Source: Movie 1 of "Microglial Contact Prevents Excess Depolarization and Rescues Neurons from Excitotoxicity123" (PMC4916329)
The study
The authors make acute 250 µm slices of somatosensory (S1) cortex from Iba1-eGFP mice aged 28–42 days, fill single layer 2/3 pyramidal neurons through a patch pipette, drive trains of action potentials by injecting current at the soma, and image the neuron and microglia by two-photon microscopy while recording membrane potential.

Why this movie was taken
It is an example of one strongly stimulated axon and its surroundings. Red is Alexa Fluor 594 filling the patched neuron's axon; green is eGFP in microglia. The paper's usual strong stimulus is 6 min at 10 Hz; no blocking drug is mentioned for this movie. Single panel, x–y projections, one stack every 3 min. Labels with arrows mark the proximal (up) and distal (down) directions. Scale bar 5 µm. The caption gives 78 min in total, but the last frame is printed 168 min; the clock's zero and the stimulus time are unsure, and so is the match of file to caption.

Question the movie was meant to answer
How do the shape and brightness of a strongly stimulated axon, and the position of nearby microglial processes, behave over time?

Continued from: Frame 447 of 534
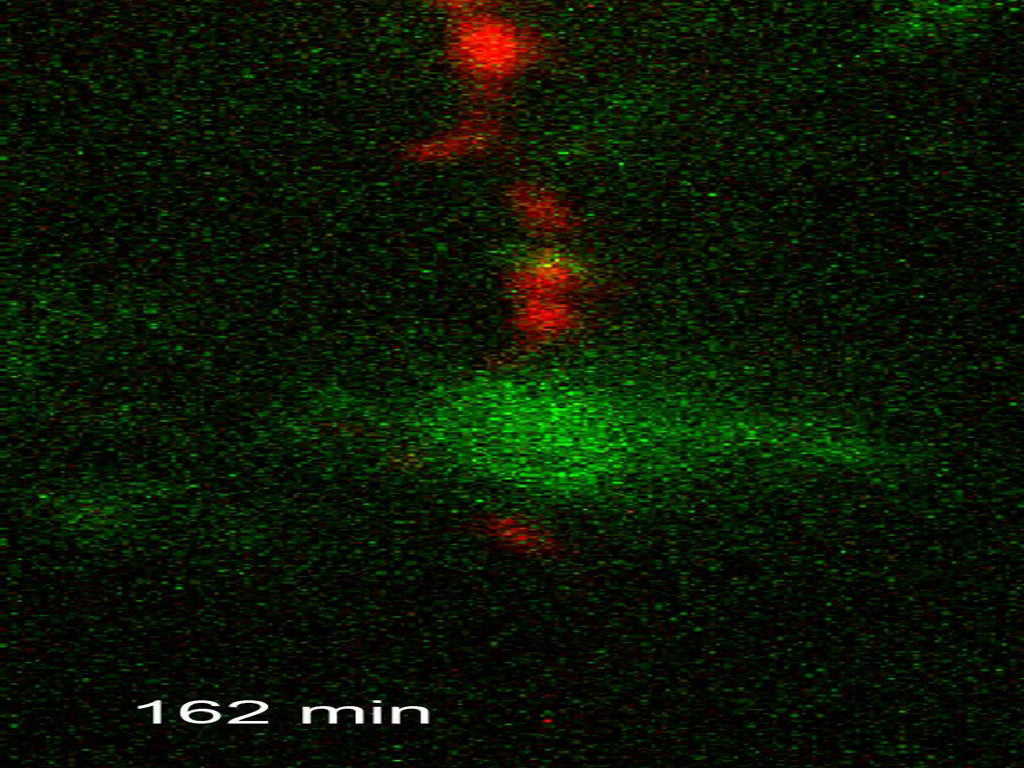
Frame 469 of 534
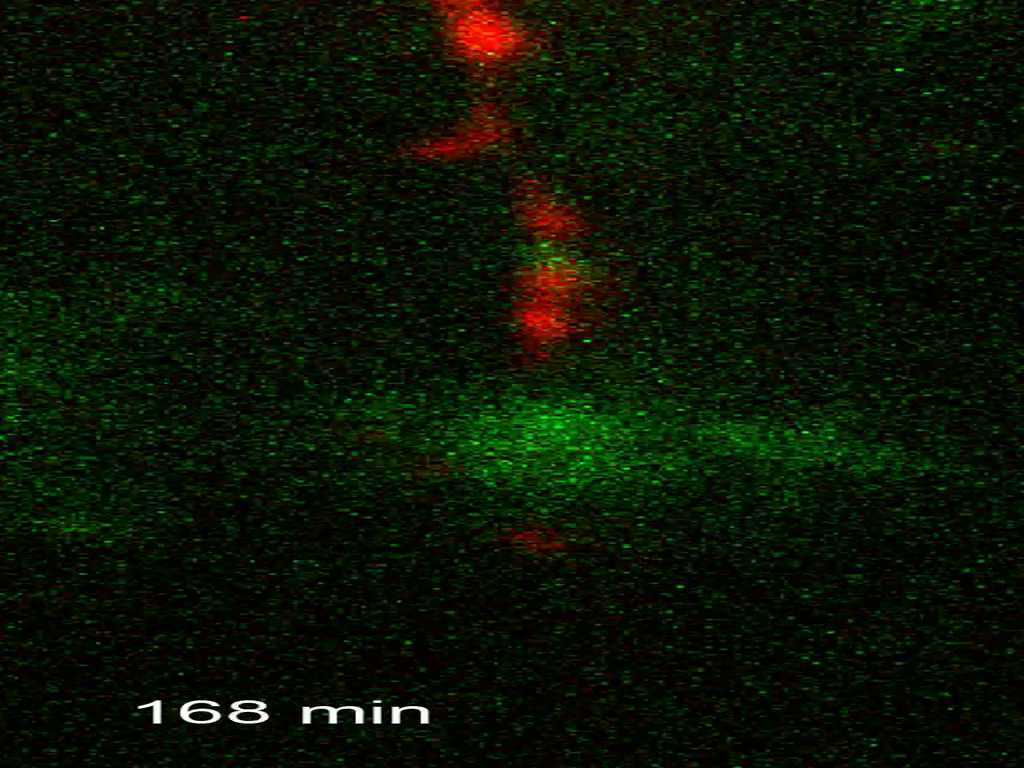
The microglia keep a process at the thinned site above the first two beads, although it does not look firmly attached. Its eGFP moves to the upper bead's flank at 165 min and returns across the gap by 168 min. It has now stayed at this bead for about 15 min, far longer than the brief visits along the beads before, which fits a tip probing the axon, perhaps guided by purines; contact or wrapping is still unproven.

The axon brings its detached-looking link almost back to the beads at 165 min, and the link is brighter and thicker by 168 min. That favours a stretched or tilted axon over fragmentation there, though the gap below the branch remains. The bulb shifts further proximally by 165 min on its faint neck, without clear enlargement.

The microglial mass shrinks fastest now, losing about 60% of its remaining signal, with its core dimming for the first time, while its opposite arm brightens transiently. The faint dye spots beside its collateral-side edge draw partly inward, consistent with a bowed axon relaxing as the mass withdraws, but they remain separate from the beads and from the last distal segment. Withdrawal of processes or sinking of the mass in depth could explain its loss.

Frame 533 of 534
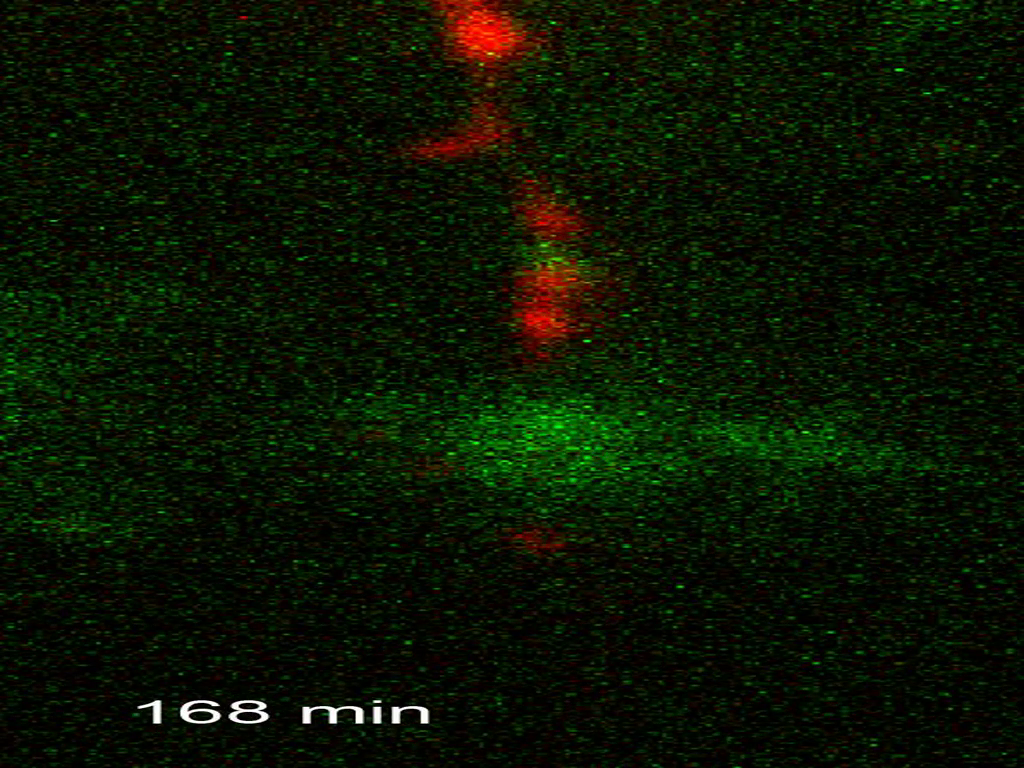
The axon and microglia show no change here, and no biological time has passed: the clock stays at 168 min and the final stack is held to the end, speckle included. The microglial streak at the gap above the first two beads therefore rests on the same six stacks as before and cannot be called attached.

Over the whole 78 min, the axon went from a traceable, mildly beaded process, through a brighter and slightly wider phase from 108 to 126 min that suggests swelling, to separated dye-filled segments with a bright proximal bulb. Microglial visits were brief at first; from 120 min eGFP crossed the axon and by 132 min formed a mass about 6 µm across. It peaked at 135 min and had lost almost nine-tenths of its signal by the end. Its size and rapid rise and fall fit converged processes at least as well as a cell body. The axon bowed around it, remained almost continuous to 147 min, then broke into faint spots.

Purine-guided recruitment to a stressed axon is plausible, but drift of microglia through the imaged depth remains open. With no stimulus mark and no unstimulated axon here, this movie cannot tie these changes to firing, nor settle wrapping or severing.

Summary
A layer 2/3 axon sustains firing by regenerating spikes with sodium channels and restoring gradients with the Na⁺/K⁺-ATPase. In other work, microglia survey such axons with processes steered partly by purines, and processes converge on axons after repeated firing (PMC5237828). From 90 to 105 min the axon stayed mildly beaded, while eGFP-bearing processes visited briefly along the beads and faded below the bend. At 108 min the axon beyond the bend about doubled in dye signal and widened slightly; to 126 min it stayed roughly one and a quarter to two times brighter, which suggests swelling. Microglia crossed it broadly by 120 min and by 132 min formed a mass about 6 µm across, smaller than a typical soma (about 10 µm, PMC3294422) and probably made of converged processes. The axon lengthened locally and bowed up to 2.5 µm around the mass. From 138 min the mass shrank steadily to about a tenth of its peak signal at 168 min. The axon's dye path around it was almost continuous to 147 min, then broke into fading spots. From 150 min the proximal axon separated into swellings, with the bulb shifting proximally on a faint neck. A small microglial process stayed at the upper bead from 153 to 168 min.

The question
The movie answers it largely for this axon. The axon was continuous and mildly beaded at 90–105 min (frames 1, 119), brighter and slightly wider at 108–126 min (frames 149, 247), bowed and faint beside the microglial mass at 132–147 min (frames 281, 347), beaded at 150 min (frame 381) and in separated segments at 168 min (frame 533). Dye beyond the second bead ended near a quarter of its starting signal, while the proximal shaft lost about a third from its peak. Microglial signal changed from brief visits to a mass across the axon that rose from 120 to 135 min and then withdrew or sank out of depth. An isolated dye-filled segment beside the axon faded gradually from the start, so bleaching or depth may explain part of the distal loss. Wrapping, severing and any link to firing remain unresolved, because there is no depth view, stimulus mark or unstimulated axon.

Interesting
1. The axon brightened and widened at 108 min, about 12 min before microglia crossed its beads. Swelling may have released signals that drew the processes. Moderately likely, but a depth change could mimic swelling and one axon cannot show cause. Image axon volume with a second membrane label in 3D, and block anion channels or P2Y12.

2. The microglial mass probably bends the axon: the second and fourth beads moved apart as it grew, and the bow followed its edge outward and inward (138–150 min), while the branch point stayed in place until 147 min. Fairly likely. The path then broke into spots, so the mass may also pinch or remove axon. Label neighbouring neurites, image in 3D, and check continuity by correlative electron microscopy.

3. A microglial process stayed near a thinning link for about 15 min (153–168 min), longer than earlier visits along the beads, and the dye piece above the bead brightened again. It might be sensing local damage or assisting repair. Confidence is low. Block P2Y12, and compare thinned with intact links over many axons.

